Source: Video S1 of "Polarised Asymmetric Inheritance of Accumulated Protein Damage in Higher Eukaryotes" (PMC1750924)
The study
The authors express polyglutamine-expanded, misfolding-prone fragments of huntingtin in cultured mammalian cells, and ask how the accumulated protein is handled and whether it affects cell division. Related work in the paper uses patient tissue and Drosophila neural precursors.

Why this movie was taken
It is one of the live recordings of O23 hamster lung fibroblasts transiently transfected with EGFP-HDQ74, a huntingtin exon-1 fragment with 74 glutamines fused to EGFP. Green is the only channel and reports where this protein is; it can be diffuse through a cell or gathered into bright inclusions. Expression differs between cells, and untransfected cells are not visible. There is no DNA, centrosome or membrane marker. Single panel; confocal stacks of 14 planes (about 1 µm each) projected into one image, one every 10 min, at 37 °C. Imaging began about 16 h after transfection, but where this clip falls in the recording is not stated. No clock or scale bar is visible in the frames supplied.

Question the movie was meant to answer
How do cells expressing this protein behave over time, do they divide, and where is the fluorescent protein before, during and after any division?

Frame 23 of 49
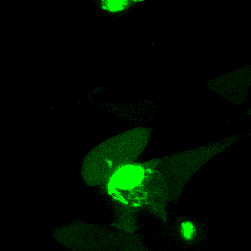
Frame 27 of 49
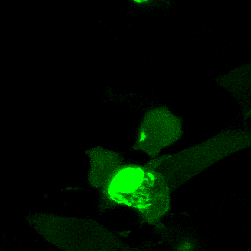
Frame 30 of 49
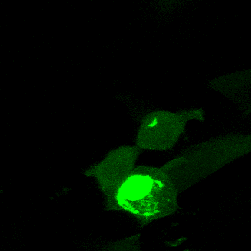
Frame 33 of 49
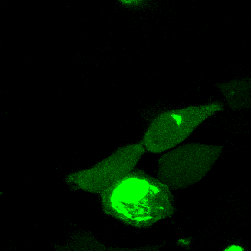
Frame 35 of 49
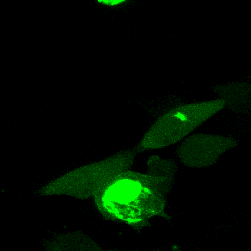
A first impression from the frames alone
The aggregate sits near the future cleavage zone, enters one daughter on its sister-facing side, then moves to the far side. Frames: in frame 24 the focus is a thin streak near the middle of the rounded mother, close to the midpoint between the two bodies seen in frame 25. It has hardly moved in frame 25, where it lies at the edge of the compact daughter roughly facing the presumed sister. It then shifts to the upper side (29-30) and toward the base of the new outward process (33). Established: an aggresome tethered to a centrosome would be expected near a spindle pole, away from the cleft. Inference: this small aggregate may be uncoupled from the spindle poles during division and be assigned by where it lies relative to the furrow, then be repositioned in early G1 by the reforming microtubule array. The notes record the later relocation but not the midzone position.

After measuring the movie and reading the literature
Protein clump sits inboard during one cell's division
In one dividing hamster cell (1 of 1 in this movie) a small huntingtin clump lies near the middle of the mother in one frame, enters one daughter on the side facing its sister, then drifts back towards that daughter's middle; where it sat relative to the spindle poles was never marked.

The test that would decide this, tracking the clump against labelled centrosomes in 3D, cannot be run on these movies. What follows is geometry in projection.

Cells with misfolded huntingtin often carry one clump. The source paper argues that it stays linked to one centrosome and so passes to one daughter. The first reader saw the small clump in Video S1 near the future cleavage zone instead.

That sighting is partly right, in one division. In frame 24 the clump is about 5 px from the centroid of the visible mother and about 4 px from the midpoint of the bodies seen 10 min later. This is a single frame: in frame 23 it was about 23 px away, and a neighbour's aggregate hides part of the mother. In frames 25-27 (3 of 3) it is on the sister-facing side, at 0.53-0.70 of the half-length. By frames 31-35 it is only 0.10-0.15 past centre, and never beyond 0.25 later. It re-centres; it does not reach the far side.

Other movies give mixed support. In 2 of 2 DNA-labelled divisions (S3, S4) the aggresome lies lateral to and inboard of one chromatid mass after anaphase onset, at fractions 0.15-0.34. But in 3 of 4 metaphase frames it is on the pole side, within 45 degrees of the plate normal; only S4 frame 6, at 58 degrees, is not. In S2 the clump is already off-centre towards its future daughter, then slightly sister-facing. A mid-way position occurs in 0 of 3.

Two readings are close. The clump may be carried passively beside the spindle (about 45%), or loosely tied to one pole and pushed off-axis (about 40%). Fig 2D supports the second: the aggresome is inboard of its pole yet nearly touches it. The paper gives an average distance below 2 um. Projection could explain frame 24 alone. Active midzone attachment is unlikely, as the clump is never on the bridge. Assignment by the furrow and microtubule-driven re-centring are untested.

The paper prints these frames in Fig 3A but describes only inheritance. Fig 2G shows a bridge-side inclusion and Fig 2F a pole-side one. Fig S2A reports secondary inclusions away from centrosomes; the S1 clump was never stained. The nearest other paper opened, PMC7658978, links asymmetric aggregate partitioning to vimentin. One-daughter inheritance is known. What is left is a modest geometrical note from three cells, two of them a different line with a different construct.

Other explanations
1) Loose, off-axis link to one centrosome, about 40%. For: 3 of 4 metaphase frames on the pole side; Fig 2C aggresome beside its pole; Fig 2D, read by eye from a check, aggresome centre at about 0.83 of the centrosome-to-centrosome axis, about 2.4 um lateral, edge under 1 um from the gamma-tubulin spot; text average <2 um. A centrosome swinging to the bridge after telophase (recalled, not tested) would also give S1 frames 25-27. Against: S4 frame 6 at 58 deg and S1 frame 24 in the middle need a link of several micrometres, but the poles are not seen. 2) Projection or a tilted spindle, about 13%: enough to explain S1 frame 24 by itself. It explains S4 less well, where the plate looks thin and edge-on. 3) Active midzone or midbody attachment, about 2%: focus never on the bridge in S1, 0 of 3 movies mid-way. Noise is excluded.

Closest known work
Nearest opened: PMC1750924 itself. Same: this division, one-daughter inheritance, printed frames. Differs: claims pole linkage and does not measure live position. Next opened: PMC7658978 (passages): Synphilin aggregates partition asymmetrically with vimentin in dividing mouse ES cells; same class of event, other protein and cell, and no midzone position or sister-facing entry in the passages read. It cites earlier vimentin work in cell lines, which a title search did not find; not opened. PMC11372896 and PMC4544019: search hits only, not opened. Eight searches of titles and abstracts gave no report of this geometry; that is a weak negative. Left as new: only the measured inboard, lateral position in 2 of 2 DNA movies and the sister-facing entry in 1 cell.

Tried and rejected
Tests needed but not possible: distance to labelled centrosomes, 3D position, finer time sampling, dynein inhibition. Tried: a dark chromatin band in smoothed S1 frames 22-25, no convincing plate. Segmentation failed for the frame-23 mother and for the sister in frames 33 and 35; not relied on. S2 watershed splits daughters unreliably from frame 17, so frames 13-16 only. S3 frame 8 masses touch and were split by k-means, so 0.15 is the least certain value; in S4 the lower mass is cut by the image edge and aggresome. A check found no focus at its fixed windows in frames 38 and 41; a check recovers it in both. Midzone attachment rejected. Dropped from my first version: the stronger wording that S3-S4 are in tension with the paper's pole linkage, because 3 of 4 metaphase frames agree with it.

